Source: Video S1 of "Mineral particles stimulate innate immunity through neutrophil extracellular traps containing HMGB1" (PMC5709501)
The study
The authors prepare calcium phosphate mineral particles carrying serum proteins, like those that form in body fluids, add them to neutrophils isolated from the blood of healthy adult volunteers, and test how neutrophils and macrophages respond.

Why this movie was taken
It is the basic live-cell recording of neutrophils cultured with the particles (roughly 1-2 µm in this experiment). Cells sit on a poly-D-lysine-coated dish at 37 °C under a laser-scanning microscope. Single panel, fluorescence over a grey transmitted-light image. Blue is a cell-permeable DNA dye (DAPI in the movie legend, Hoechst 33342 in the methods). Green is Sytox, a DNA dye that cannot cross an intact cell membrane. In the related still figure the particles carry green FITC-albumin and Sytox is shown red; the movie legend does not say whether the particles are labelled here. One image every 3 min, 53 frames, played at 5 frames/s. No clock or scale bar is visible, and the time of the first frame relative to particle addition is not stated.

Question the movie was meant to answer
Do neutrophils change after mineral particles are added, and if so, how and when do the cells, their DNA and the two dye signals change?

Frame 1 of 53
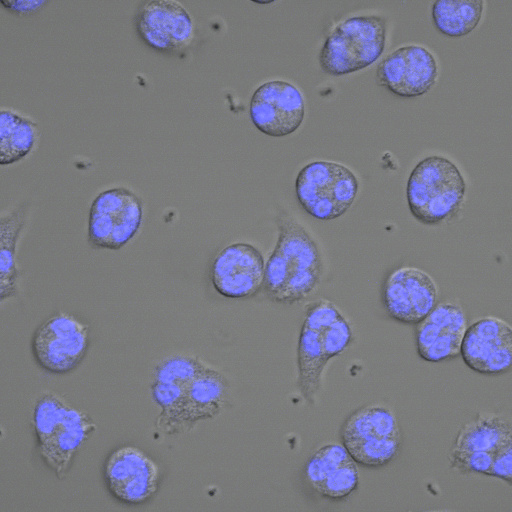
These are human blood neutrophils, short-lived phagocytes that crawl by actin-driven protrusion, engulf particles and carry granules packed with proteases and antimicrobial proteins. Their DNA is compacted into several lobes joined by thin strands, a shape thought to help them squeeze through tissue. The experiment asks what happens when they meet protein-coated calcium phosphate: they could ignore it, engulf it and survive, or die, either with the nucleus shrinking or with chromatin swelling and escaping as extracellular traps. The two DNA dyes separate these outcomes, since the permeant dye enters every cell, whereas Sytox reaches DNA only once the plasma membrane fails or DNA is released.

At this point the population looks alive and intact. Every nucleus takes the permeant dye and none shows Sytox signal; most have distinct lobes, many with denser rims, as expected of heterochromatin packed against the nuclear envelope. The cytoplasm is finely granular. Many cells are still round, while others have spread or polarised, with ruffled edges or a drawn-out tapering end, so adhesion and probably motility are under way. The small dark clumps between cells are probably the mineral particles, loosely aggregated. Most lie free, so little uptake is evident, although a particle already inside could be hidden among granules and nuclear lobes.

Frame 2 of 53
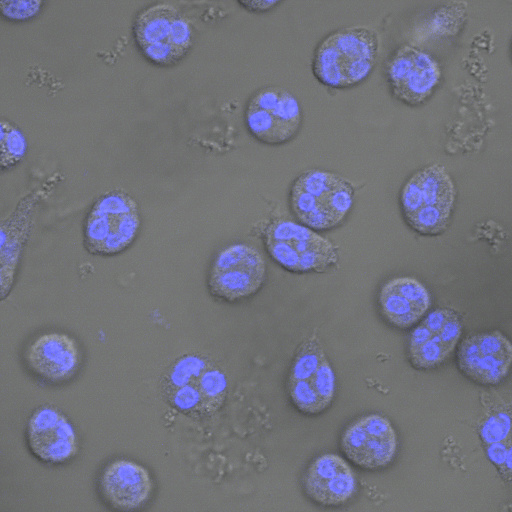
The neutrophils now face far more mineral, and they remain intact and motile. Broad granular aggregates lie between cells that had only small clumps nearby, so the main particle dose probably arrived or settled during this interval; a focus shift may exaggerate the change. The sparse clumps in the first frame may therefore have been early particles or debris, rather than the full exposure.

Actin-driven crawling continues: the central polarised cell has turned and now abuts the four-lobed neighbour, while the teardrop cell has swung its narrow end to the opposite side. At the left edge, an elongated cell's tip touches an aggregate, and a formerly spread cell has rounded up beside another. These contacts could precede uptake, but no engulfment is clear.

Nuclear lobes look more separate and sharply rimmed, probably because of the new focal plane rather than condensation. No Sytox signal appears, so there is no sign yet of membrane failure or DNA release.

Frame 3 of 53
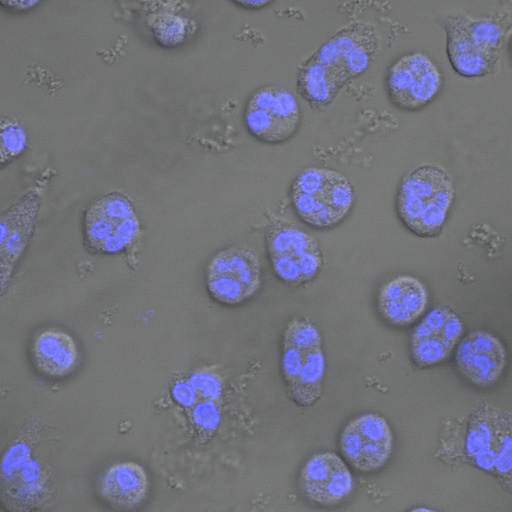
The neutrophils are becoming more migratory while their membranes stay intact, and several now work directly against the mineral. The lower-left cell has shifted by much of a cell diameter and spread, leaving fine strands behind, probably retraction fibres where adhesions released late. The large upper cell has gone from oval to elongated, its lobes strung along its axis, which shows how a segmented nucleus deforms with the cell body. Such changes within 3 min fit actin protrusion at the front and myosin contraction at the rear.

The three-lobed cell beside the lower aggregate has narrowed and pushed into it, and the cell at the lower right edge now meets a clump. The top-right cell lies where part of an aggregate had been, so it may have covered or engulfed it. The rest of that aggregate vanished with no cell over it, so drift also redistributes particles, and uptake remains unproven.

Lobes remain distinct and no Sytox signal appears. Faint extracellular patches of permeant dye were already present, so they are not new DNA release.

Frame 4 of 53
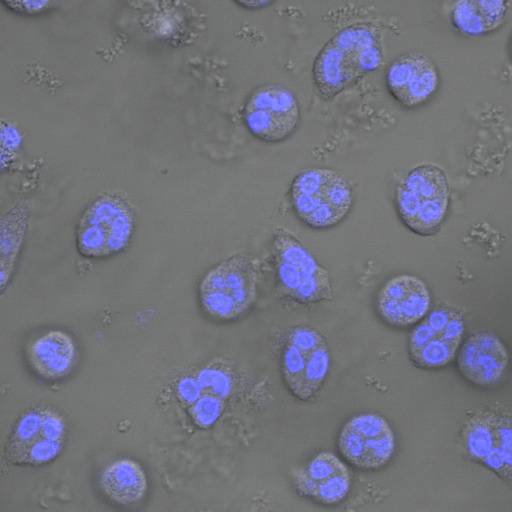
The neutrophils are still crawling vigorously, and nothing yet suggests they are dying. The lower-left cell has crawled most of the way back to where it stood 6 min ago and pulled itself into a compact body with three separate lobes. The fine strands lay over that earlier position, so they could have been retraction fibres, as I suggested, or a thin edge that led the cell back. The central cell has become angular and its lobes have crowded together, while its left neighbour extends toward it and one of the lower paired cells pushes out a granular protrusion. Cortical actomyosin probably drives these reversible changes.

Mineral is still settling or moving, with new clumps near the right and left edges. The top-right cell has moved away, leaving no obvious aggregate where it had been, which fits uptake but also drift. The upper-left cell, now ringed by particles, has lost nuclear detail, probably because it left the focal plane.

Elsewhere lobes remain distinct, and there is no Sytox signal, so early mineral contact has not visibly breached membranes.

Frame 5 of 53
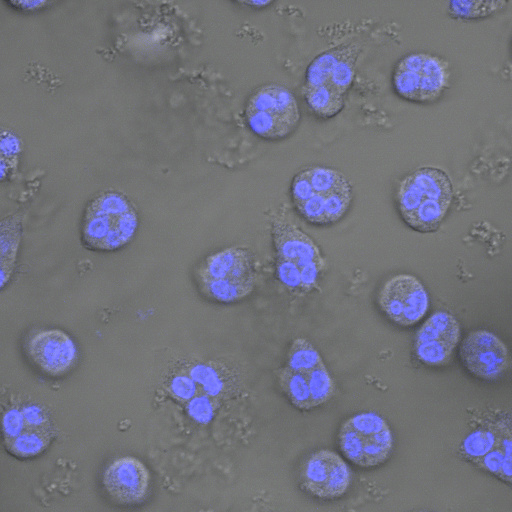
The neutrophils keep crawling and probing the mineral, but their responses are diverging. The large upper cell has withdrawn from the aggregates around it and moved up against its round neighbour, trailing a narrow granular end. Those clumps remain largely in place, so contact does not oblige a cell to engulf or stay.

The three-lobed cell beside the lower aggregate behaves differently: it holds its position with a thin, granular margin spread around its lobes and against the clumps. This could be flattening to take up material too large to swallow whole, though ordinary spreading would look similar. The cell at the lower right edge is also broad and touches mineral.

Elsewhere, the central cell extends a tapered, granular end, while the smaller of the lower pair has retracted its protrusion and rounded up, so that shape change was reversible. The upper-left cell is still a blur among particles, and its fate is unreadable. Focused nuclei remain lobed and no Sytox signal appears, so membranes still hold.

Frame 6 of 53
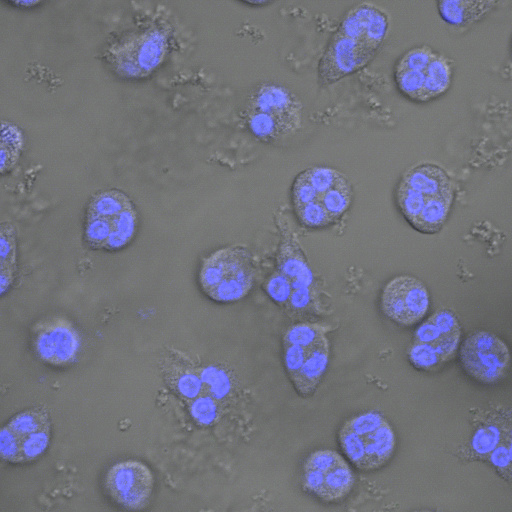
The neutrophils remain intact and motile, and the clearest behaviour is crawling with a defined front and rear. The central cell's nucleus has moved away from its lengthening tapered end, while thin ruffles have opened opposite. The teardrop cell has moved toward it and reversed its taper, so their ruffled margins now nearly meet. This fits actin assembly at the fronts and myosin contraction at the rears; mutual attraction is possible, but a chance encounter would look similar.

The large upper cell has repolarised. Having just moved up against its round neighbour with a narrow end behind, it has travelled most of a cell diameter back toward that end and now trails a new taper on the opposite side. Front and rear can therefore swap within 3 min. The central cell's tapered end, which I took for an extension, now looks like a tail.

The upper-left cell is back in focus, spread among mineral with distinct nuclear lobes, so its blur was not nuclear breakdown. The upper cell's former round neighbour has flattened into a ragged margin beside particles, perhaps beginning uptake. Sytox remains absent.

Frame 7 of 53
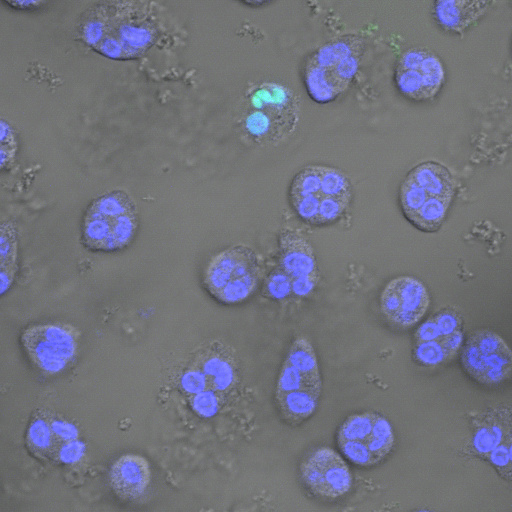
The first neutrophil has lost its membrane barrier. The cell that went ragged beside particles last frame now admits Sytox, strongly in its upper lobes and weakly in the lower one, suggesting the dye is still entering or binding. Its cytoplasm has thinned around coarse specks, yet its lobes remain compact and separate. Permeabilisation therefore came before any visible chromatin swelling, which fits lytic death better than classical NET formation, where chromatin usually decondenses first. Its earlier ragged flattening was probably the start of this failure rather than uptake; mineral-induced membrane or lysosomal damage is possible but not shown.

Green signal also appears on a few aggregates near the upper-right cells. Because most clumps lack it, adsorbed extracellular DNA is likelier than uniform particle labelling, though its source is unclear.

Other nuclei exclude Sytox, and crawling continues: the teardrop cell has reversed its taper and pulled away from the central cell, so their contact was transient.

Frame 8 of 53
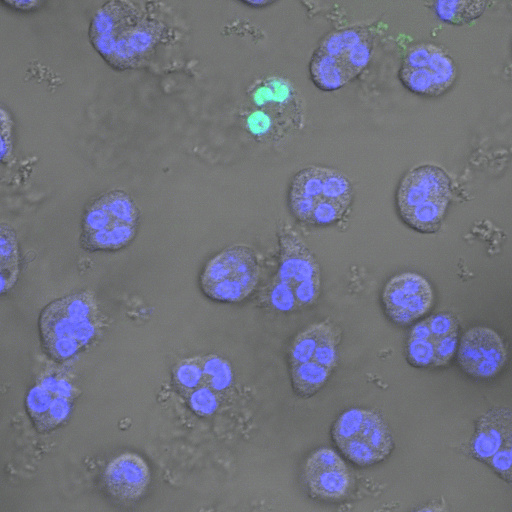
The ruptured neutrophil has now lost its barrier completely: Sytox has filled the lower lobe, only weakly stained 3 min ago, and all its lobes stain strongly. The lobes have not swollen, and no chromatin spills into the pale, coarse cytoplasmic remnant. The rising signal therefore reports dye reaching more binding sites, not DNA spreading, which still fits lytic death, though later decondensation remains possible.

Its neighbours show the death is not yet spreading. The two lower-left cells have crawled together until a granular protrusion bridges them, and the teardrop cell has advanced with a ruffled front. The three-lobed cell by the lower aggregate has pulled in its thin margin, leaving the clumps behind, so its spreading was reversible, not the engulfment I considered.

Near the top right, green-marked clumps now touch two cells, and some signal overlies the edge cell's cytoplasm, either adhering or internalised. Those cells' nuclei exclude Sytox, so this contact has not permeabilised them.

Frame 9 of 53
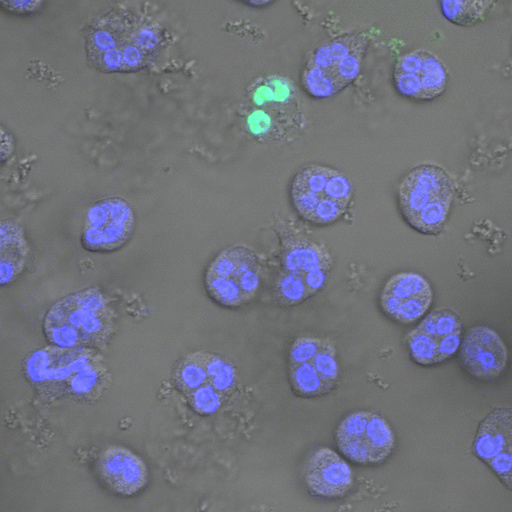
The two lower-left neutrophils have closed the gap that a protrusion bridged, and the lower one is now spread broadly against its partner. Its four clustered lobes have become a long, bent band with blurred boundaries. Traction from spreading probably pulled the flexible nucleus out and brought its connecting segments into view. Early chromatin loosening or lobe fusion could look similar, but the cell's ruffled margin and exclusion of Sytox argue that it is alive, so whether distinct lobes return will be the test.

Near the top right, two green-marked clumps have shifted in step with the adjacent neutrophils, while unmarked clumps away from cells barely moved. They are therefore probably attached to the cell surfaces and towed by crawling, which favours adhesion over chance contact but does not show engulfment.

The ruptured neutrophil stays fixed in place, its strongly Sytox-stained lobes still compact and confined. No second cell has lost its barrier, so six minutes after the first death the others still hold.

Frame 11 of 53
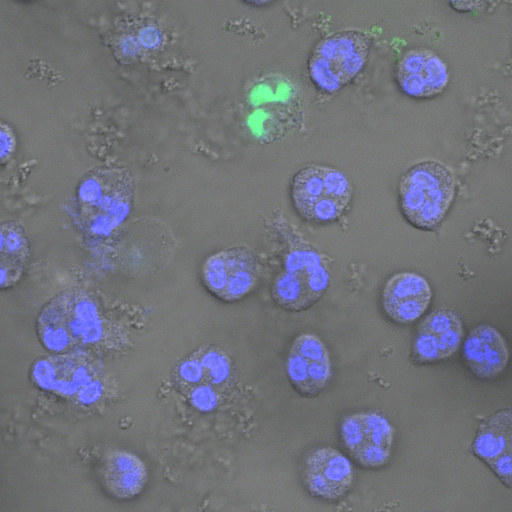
A second neutrophil is now losing its membrane barrier, again one in contact with mineral. The upper-left cell, broad among particles six minutes ago, first contracted with its lobes crowded together, then became ragged and coarse as faint Sytox signal entered its two visible lobes. Those lobes stay round, so permeabilisation again precedes obvious chromatin spreading. In the first ruptured cell, the lobes have broadened and the lower one has opened into a crescent, possibly early chromatin loosening after lysis.

Beside the former oval cell at mid-left, a thin, balloon-like ghost with a diffuse haze of DNA dye appeared abruptly, along with wispy permeant-dye strands. That cell moved away and spread, still excluding Sytox with its nucleus compact, so the ghost may be a dead cell that drifted in rather than its own rupture; a detached bleb is also possible.

The lower-left cell's band-like nucleus has partly regained separate lobes without Sytox entry, favouring reversible stretching over decondensation.

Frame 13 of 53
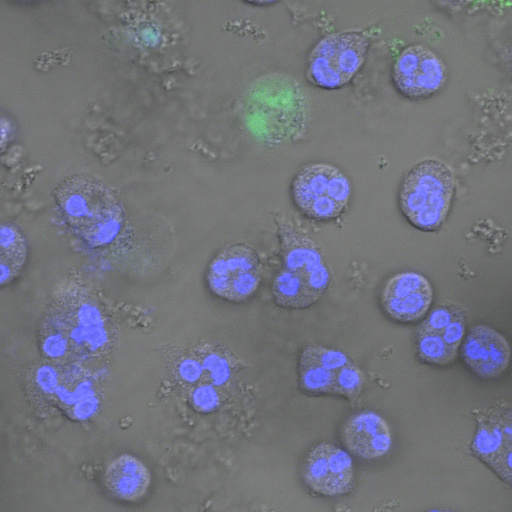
The first ruptured neutrophil is now unpacking its chromatin. Its sharp lobes lost about a third of their peak Sytox brightness within 3 min, while the stained area grew by about 70% over 6 min into a haze through the rounded remnant, leaving blurred patches. The total signal fell only slightly and then recovered, and neighbours stay in focus, so most of the dimming is probably DNA diluting into the dead cytoplasm as the nuclear envelope fails. Because the lobes had been bright enough to saturate, some dye loss could be hidden. This makes the crescent in the last note more likely early decondensation. Granule proteases or histone modification could drive it, but here it follows permeabilisation, and DNA stays largely within the remnant rather than forming an obvious extended trap.

The second dying cell has gone further: its body has broken into granular residue among mineral, leaving one hazy, weakly Sytox-positive core. The ghost's DNA haze has also thinned, consistent with dispersing remains.

The lower-left pair and the three-lobed cell have ragged, thinned margins against mineral, as the first cell did before rupture, yet still exclude Sytox. Cells with little mineral contact remain compact, and the former oval one is crawling.

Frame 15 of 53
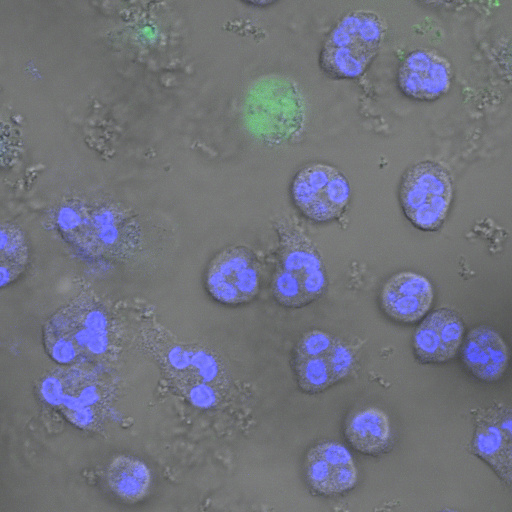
The first ruptured neutrophil has nearly finished unpacking its nucleus. The patches that still marked its lobes have merged, and Sytox now fills most of the rounded remnant, broken only by dark granular specks. Chromatin has therefore probably lost its envelope and expanded into the dead cytoplasm, yet it stays within the remnant rather than spreading as an obvious extracellular trap.

The second dead cell diverges: its hazy core has shrunk to a small, strongly Sytox-positive spot among mineral. Membrane failure thus need not lead to swollen chromatin; this DNA may have condensed, or most may already have dispersed. At the left edge, a coarse granular body may be a third dying cell, but its nucleus is not visible.

The three-lobed cell sent out a broad granular protrusion, then moved along it away from the clumps, still excluding Sytox. Its ragged margin was therefore at least partly active spreading, although that does not rule out early damage. The former oval cell has become ragged beside the ghost's residue but also holds its barrier.

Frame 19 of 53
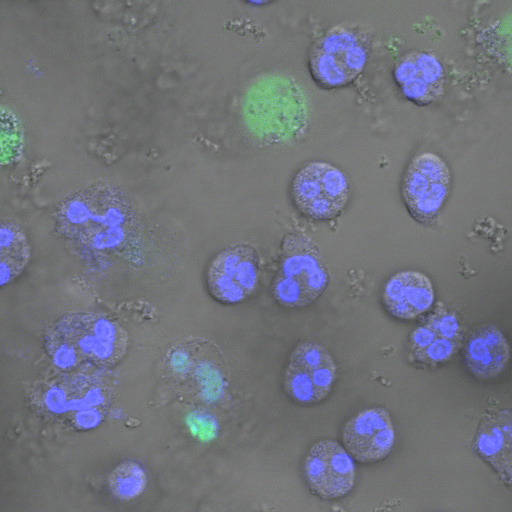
Membrane failure has spread to more neutrophils, and the three-lobed cell shows its sequence. It retracted its protrusion, then its cytoplasm paled and it rounded inside a thin, balloon-like outline. Its lobes dimmed by about a fifth in the permeant dye without enlarging or admitting Sytox, which entered within the next 3 min. The lower lobe, strongly stained and still compact, now lies outside that outline, probably pushed out as the envelope burst, while the others are weak and blurred. Osmotic swelling would fit, and dimming at constant lobe size favours dye loss over chromatin loosening before Sytox entry here. Its ragged margin may have been a warning as well as active spreading.

The coarse body at the left edge has gained Sytox over speckled contents, confirming a dead cell, and another at the upper right edge shows a diffuse haze like the first remnant's. The second dead cell's bright spot disappeared within 3 min, so its DNA dispersed, was degraded or left focus.

Death remains selective: the former oval cell, despite its ragged edge, spread with its lobes intact. One cell in the right-hand trio abruptly turned knobbly, perhaps blebbing, but excludes Sytox.

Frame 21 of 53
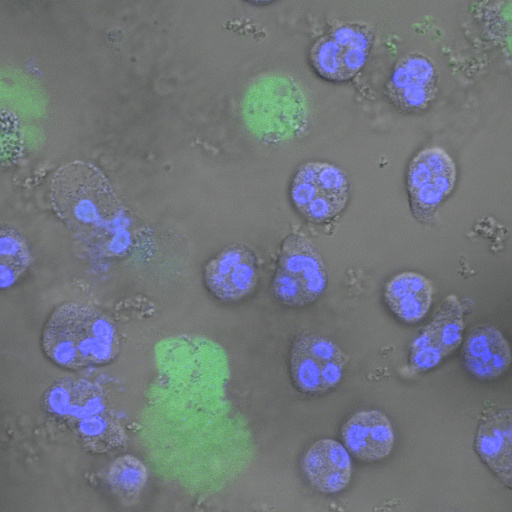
Chromatin is now escaping from dead neutrophils as extracellular DNA. In the three-lobed cell, the compact, strongly Sytox-stained lobe expelled through the ruptured edge became a cloud larger than a cell within 3 min, while the remaining lobes merged and filled the body. The cloud then expanded more slowly. Such fast swelling suggests chromatin already loosened, perhaps by proteases or histone modification, springing open once unconfined. It resembles an extracellular trap, unlike the first remnant, whose DNA remains enclosed. Permeant-dye signal largely vanishes there, probably through dilution and Sytox competition. The left-edge dead cell also released a haze, but only in the last 3 min.

The former oval cell is following the same route: its cytoplasm abruptly paled inside a balloon-like outline and its lobes dimmed, with perhaps a trace of Sytox. Its ragged edge was a warning after all. The knobbly cell instead elongated with its lobes distinct, so those bulges were probably motile protrusions rather than death-related blebs.

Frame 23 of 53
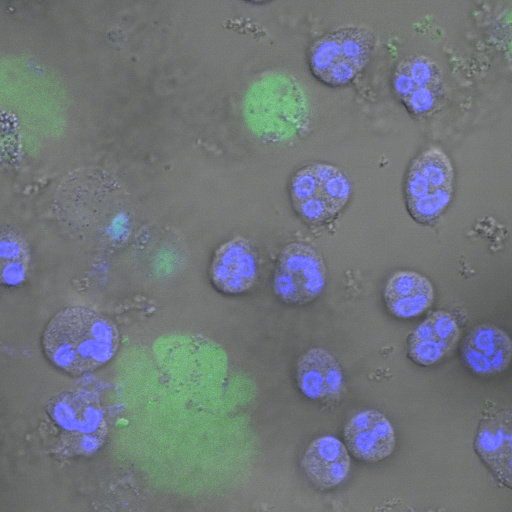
Chromatin released by the dead neutrophils is now reaching their neighbours. The three-lobed cell's Sytox-stained cloud has widened mainly toward the lower-left pair, and the left-edge haze has also spread, dimming as it thins. A mineral clump in the first cloud's path brightened stepwise as the DNA reached it and shifted toward the lower-left cell. This supports DNA adsorbing to calcium phosphate, which binds DNA well, as the source of signal on the clumps.

The former oval cell has lost its barrier: Sytox entered two still-compact lobes, and 3 min later one compact lobe and a separate hazy patch remain beside a fading ghost. One lobe probably loosened or was displaced, and permeant-dye loss again preceded clear Sytox entry.

The small lower-left cell abruptly became faint granular residue without Sytox signal, so it either lysed or left focus. The rounded upper partner of the pair excludes Sytox, but its lobes have stopped rearranging, possibly because motility is failing. Most other cells remain intact.

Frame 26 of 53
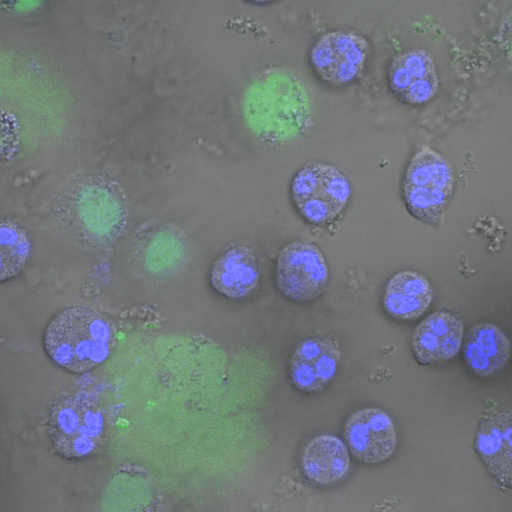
The dead neutrophils are unpacking chromatin within minutes of losing their barrier, by now a recurring sequence. The former oval cell's compact lobe has swelled steadily over 9 min into a smooth Sytox body inside the ghost, and its hazy patch has expanded too. Both lose permeant-dye signal as Sytox rises, consistent with dye competition and dilution. The small lower-left cell did lyse: weak Sytox appeared over its residue, then a broad body filled within 3 min, so its nucleus was probably out of focus before.

The three-lobed cell's cloud spreads and fades, and its body has dimmed nearly to match, as if DNA is leaking into the cloud. Mineral clumps there stand out more brightly, supporting adsorption. The first remnant remains confined, so release still varies.

The upper lower-left cell's lobes remain frozen, strengthening the case for motility failure, whereas its partner's bent nucleus regained three lobes, so that cell is still remodelling. Many cells with little mineral contact still exclude Sytox and rearrange their lobes.

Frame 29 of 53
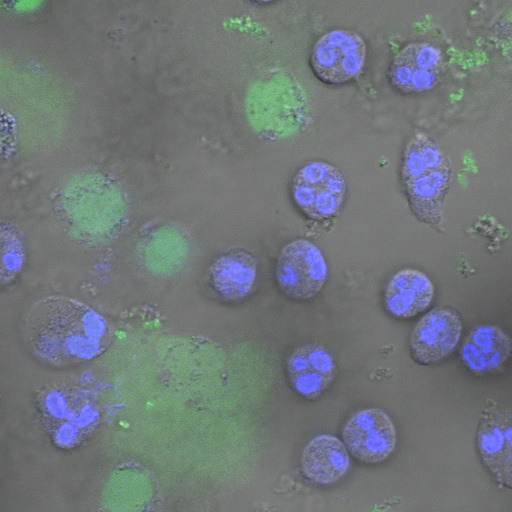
DNA released by dead neutrophils is now reaching distant mineral, and the first remnant has begun to leak. That remnant had held its swollen chromatin for about 40 min, but within 3 min it lost about a fifth of its Sytox signal while a faint plume spread from it over the clump at the top, which turned from unmarked to strongly Sytox-positive. Other dead bodies did not dim, so this is loss from the remnant rather than bleaching, and its outline survives, so the escape is partial. The clumps near the upper-right cells also became Sytox-positive, with signal weakening away from that corner, just after a haze appeared by the dead cell at the edge. Uniform particle labelling would not switch on clump by clump beside fresh plumes, so adsorbed DNA fits much better. Intact cells beside these clumps still exclude Sytox and rearrange their lobes.

The upper lower-left neutrophil, whose motility seemed to be failing, has suddenly swollen into a pale balloon-like outline with blurred, enlarged lobes. Sytox has not entered, so nuclear change precedes detectable permeabilisation here; osmotic failure is likely. Its partner still reshapes its nucleus.

The former oval cell's chromatin bodies keep swelling, one much faster than the other.

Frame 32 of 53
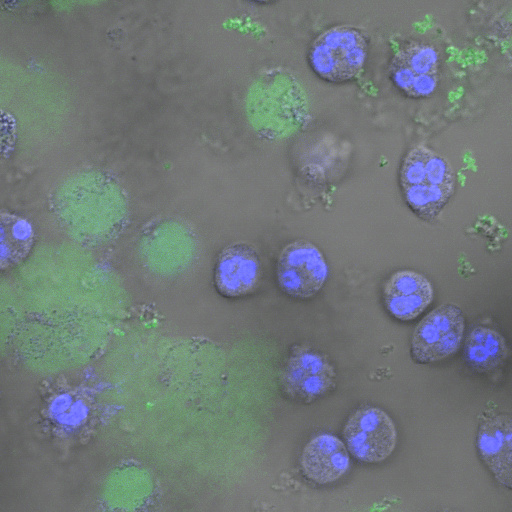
The upper lower-left neutrophil has burst and released its chromatin, completing the sequence its swelling predicted. Within 3 min its enlarged lobes dissolved into a haze carrying both dyes; 3 min later Sytox-stained DNA filled the body and billowed beyond it, then spread more slowly. Its lobes had blurred and enlarged before any Sytox entered, so the nucleus probably loosened before the barrier failed, perhaps through envelope breakdown, and rupture freed chromatin ready to expand. This is closer to classical NET formation than the first cell's death, where compact lobes took up Sytox first.

Its lower partner has drawn its lobes together and become ragged and knobbly, a state that preceded lysis in several cells, but it still excludes Sytox; the cell below centre and the outermost cell of the right-hand trio have turned knobbly too. The round four-lobed cell above centre lost two lobes from view, then became a blur over a small granular foot beside mineral. It may have lifted out of focus or begun to lyse, and the absence of Sytox cannot yet decide.

The first remnant's plume has faded, and its Sytox signal is now about 30% below its level before the leak, though its outline persists. A clump between the two uppermost cells keeps gaining signal, consistent with continuing DNA adsorption, while both cells remain intact.

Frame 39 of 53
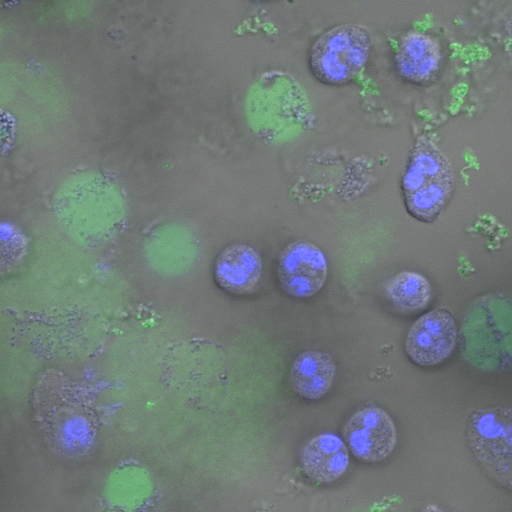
Neutrophil lysis is still spreading, in cells that were intact late into the exposure. The blurred four-lobed cell above centre proved to be dying: its nucleus became a permeant-dye haze, Sytox entered 3 min later and chromatin then swelled. Within another 6 min only granular debris remained, while a Sytox cloud appeared about a cell diameter away, probably its DNA displaced, though an out-of-focus source is possible.

The outermost cell of the right-hand trio lost its sharp lobes to a blur, then only small compact pieces were visible. Within 6 min Sytox filled a swollen but confined body, while its touching neighbour stayed intact, so contact with a dying cell is not immediately lethal. The trio's upper cell has rounded with hazy lobes, without Sytox; focus may contribute.

The ragged lower-left partner recovered a smoother outline, then abruptly paled, its nucleus merging into one blurred mass, which resembles the stage before rupture. The knobbly cell below centre instead smoothed and rounded, so raggedness alone predicts death poorly. Older extracellular clouds are fading, probably by dilution or bleaching.

